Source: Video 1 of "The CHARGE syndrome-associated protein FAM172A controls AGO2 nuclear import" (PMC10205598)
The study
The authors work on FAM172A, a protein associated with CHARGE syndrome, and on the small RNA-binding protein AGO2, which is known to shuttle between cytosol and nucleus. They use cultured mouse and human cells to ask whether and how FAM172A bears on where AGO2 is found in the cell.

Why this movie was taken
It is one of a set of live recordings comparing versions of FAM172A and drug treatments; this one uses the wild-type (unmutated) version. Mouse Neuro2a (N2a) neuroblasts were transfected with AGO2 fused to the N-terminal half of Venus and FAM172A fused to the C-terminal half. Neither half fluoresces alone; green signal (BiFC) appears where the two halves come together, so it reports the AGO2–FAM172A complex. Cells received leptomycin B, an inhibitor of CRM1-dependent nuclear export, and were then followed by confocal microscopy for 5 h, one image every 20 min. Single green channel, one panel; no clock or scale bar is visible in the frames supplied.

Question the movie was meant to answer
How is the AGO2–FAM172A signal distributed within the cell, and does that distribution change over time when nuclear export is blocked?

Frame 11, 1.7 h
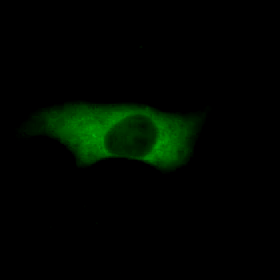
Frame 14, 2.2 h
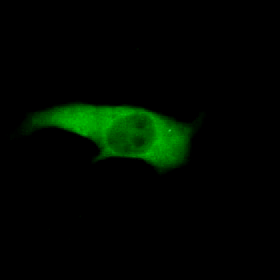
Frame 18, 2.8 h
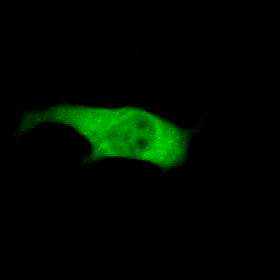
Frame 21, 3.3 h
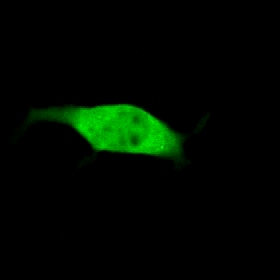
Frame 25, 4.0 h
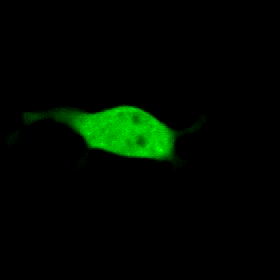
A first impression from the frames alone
The complex goes from excluded to mildly enriched in the nucleus, with no clear plateau and without emptying the cytosol. By the notes' estimates, the nuclear/cytoplasmic ratio is about a third at 1.7 h, about 0.6 at 2.2 h, about 1 near 4.0 h and 1.2-1.3 at 5.0 h. A nucleus that had merely become leaky should tend toward equal levels, so passing parity favours active import, assembly inside the nucleus or nuclear binding. The cytosol stays bright, which suggests a retained or replenished pool. The ratio is still rising in the last image, so the end point is unknown. Greater cell thickness over the nucleus could explain part of the excess. Without an untreated cell, the rise cannot be assigned to leptomycin B.

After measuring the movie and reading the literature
Nuclear filling is real; the published figure conflicts
With nuclear export blocked, the AGO2–FAM172A signal in the one cell filmed climbs from about a quarter of the cytoplasmic level to about equal or slightly above it in the nucleus; the paper already plots this rise against untreated cells, and the images above parity come later than the image its figure appears to label 5 h.

Limits first: this is one cell in one plane, with no vehicle-treated WT movie, inert protein or z-stack, so the movie alone cannot assign a cause.

Blocking CRM1 should trap in the nucleus a complex that normally shuttles. In 1 of 1 WT cell the AGO2–FAM172A signal does accumulate there. With jittered nuclear and perinuclear masks, the nuclear/cytoplasmic ratio is 0.26 at the start, 0.37 at frame 11, 0.58 at frame 14, 0.97 at frame 25 and 1.13 at frame 31. The direction is clear in this cell. The end value is softer: only 3 of 18 distinct images are firmly above one, and against brighter cytoplasm the ratio is 1.01-1.08. The late outline is almost invisible and the cell has contracted, so geometry may explain the excess.

The rise slows, and the last three images differ by less than their uncertainty. A saturating curve fits better than a line, but no plateau is reached. Perinuclear brightness holds, yet the extranuclear sum falls 26% from frame 18 while the nuclear sum gains a similar amount in a near-flat total. That resembles redistribution with contraction holding density up, though rounding could also remove cytoplasm from the plane. Before frame 18 total signal rises 2.7-fold, which import alone does not explain.

Passing parity is weak evidence for active import, because inert proteins can also sit there (established knowledge). Mutants are stronger: one NLS-mutant cell stays at 0.00-0.07 and one phosphodead cell at 0.20-0.27, though both were measured with a different cytoplasm reference and the mutant starts lower. The ivermectin movie could not be measured. The paper supplies what the movies lack: 25 vehicle cells that stay flat, and ivermectin blunting in 20. Leptomycin dependence is therefore shown in the paper, not here. Nuclear assembly of new BiFC is untested.

The clock is a real problem. The 31 frames contain 18 distinct images, and the first five are nearly static before a 1.83-fold jump. The published strip of this cell labels as 1 to 5 h what I match by eye, 5 of 5 panels, to frames 13, 14, 16, 18 and 19, consecutive images. Its '5 h' panel has a ratio of 0.84, close to the plotted mean, and every image above parity comes later. In V2 the 5 h panel is the last frame. I cannot tell which timing is wrong, so no hourly rate should be taken from this movie.

The steady nuclear increase is the paper's own stated and plotted result. What remains is a marginal overshoot in one cell and a timing question for the authors.

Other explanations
Probabilities refer to the main cause of the rise unless stated; causes may combine.

1. Passive leak or a dying cell (about 5%): argued against by the 2 control cells and the paper's 25 vehicle cells; untested here, as there is no inert reference protein.

2. Assembly of new BiFC in the nucleus, from separately imported halves (about 15%): BiFC is slow and close to irreversible, and total signal rises 2.7-fold up to f18. After f18 the total is flat while N/C still rises 0.76 to 1.13, so new net signal is not needed late. Needs bleaching or cycloheximide; cannot be run.

3. Thickness, focus or rounding produces the excess above 1 (about 50% for the excess alone, under 5% for the whole rise): the cell contracts, the nucleolar pattern blurs at f31, and the excess shrinks to 1-8% against brighter cytoplasm. Needs z-stacks; cannot be run.

4. Selective nuclear binding: untested. Nucleoli stay dark, at about half to 0.7 of nucleoplasm.

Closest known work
Nearest: PMC10205598 (source, opened): same cell, same rise, with vehicle, NLS-mutant and ivermectin controls. What is left as new is small: one cell that ends near or slightly above parity, where the WT mean does not, and a figure-movie timing conflict.

PMC6250434 (passages opened): FIH is carried in with HIF1α through importin β1 and exported by leptomycin-sensitive exportin 1. Same logic of partner-assisted import opposed by CRM1 export; different proteins, immunostaining of fixed cells in the passages read.

PMC5570423 (not opened, abstract opening only): TNRC6A NLS with importin-α, another NLS-bearing Argonaute partner; structural.

PMC6451007 (not opened, abstract opening only): tubulin exported by CRM1; leptomycin causes nuclear accumulation. Same generic drug response, different cargo.

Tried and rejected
Automatic darkest-disc nucleus finding in the control movies failed (it often landed in thin cytoplasm, giving false values of 0.4-0.9); replaced by hand-seeded discs, whose cytoplasm reference differs from the ring used in the main movie. V3 hand discs missed the nucleus in early frames; its scattered 0.67-0.92 values are not used, so the ivermectin movie neither supports nor refutes. Whole-cytoplasm denominators were rejected because thin processes inflate N/C to 1.34. The offset check in a check did not actually apply the offset, so black-level sensitivity is untested. The apparent lag in frames 1-10 is not interpreted: static images and the jump suggest uneven spacing or changed acquisition. Literature searches found no separate live AGO2-complex import curve.

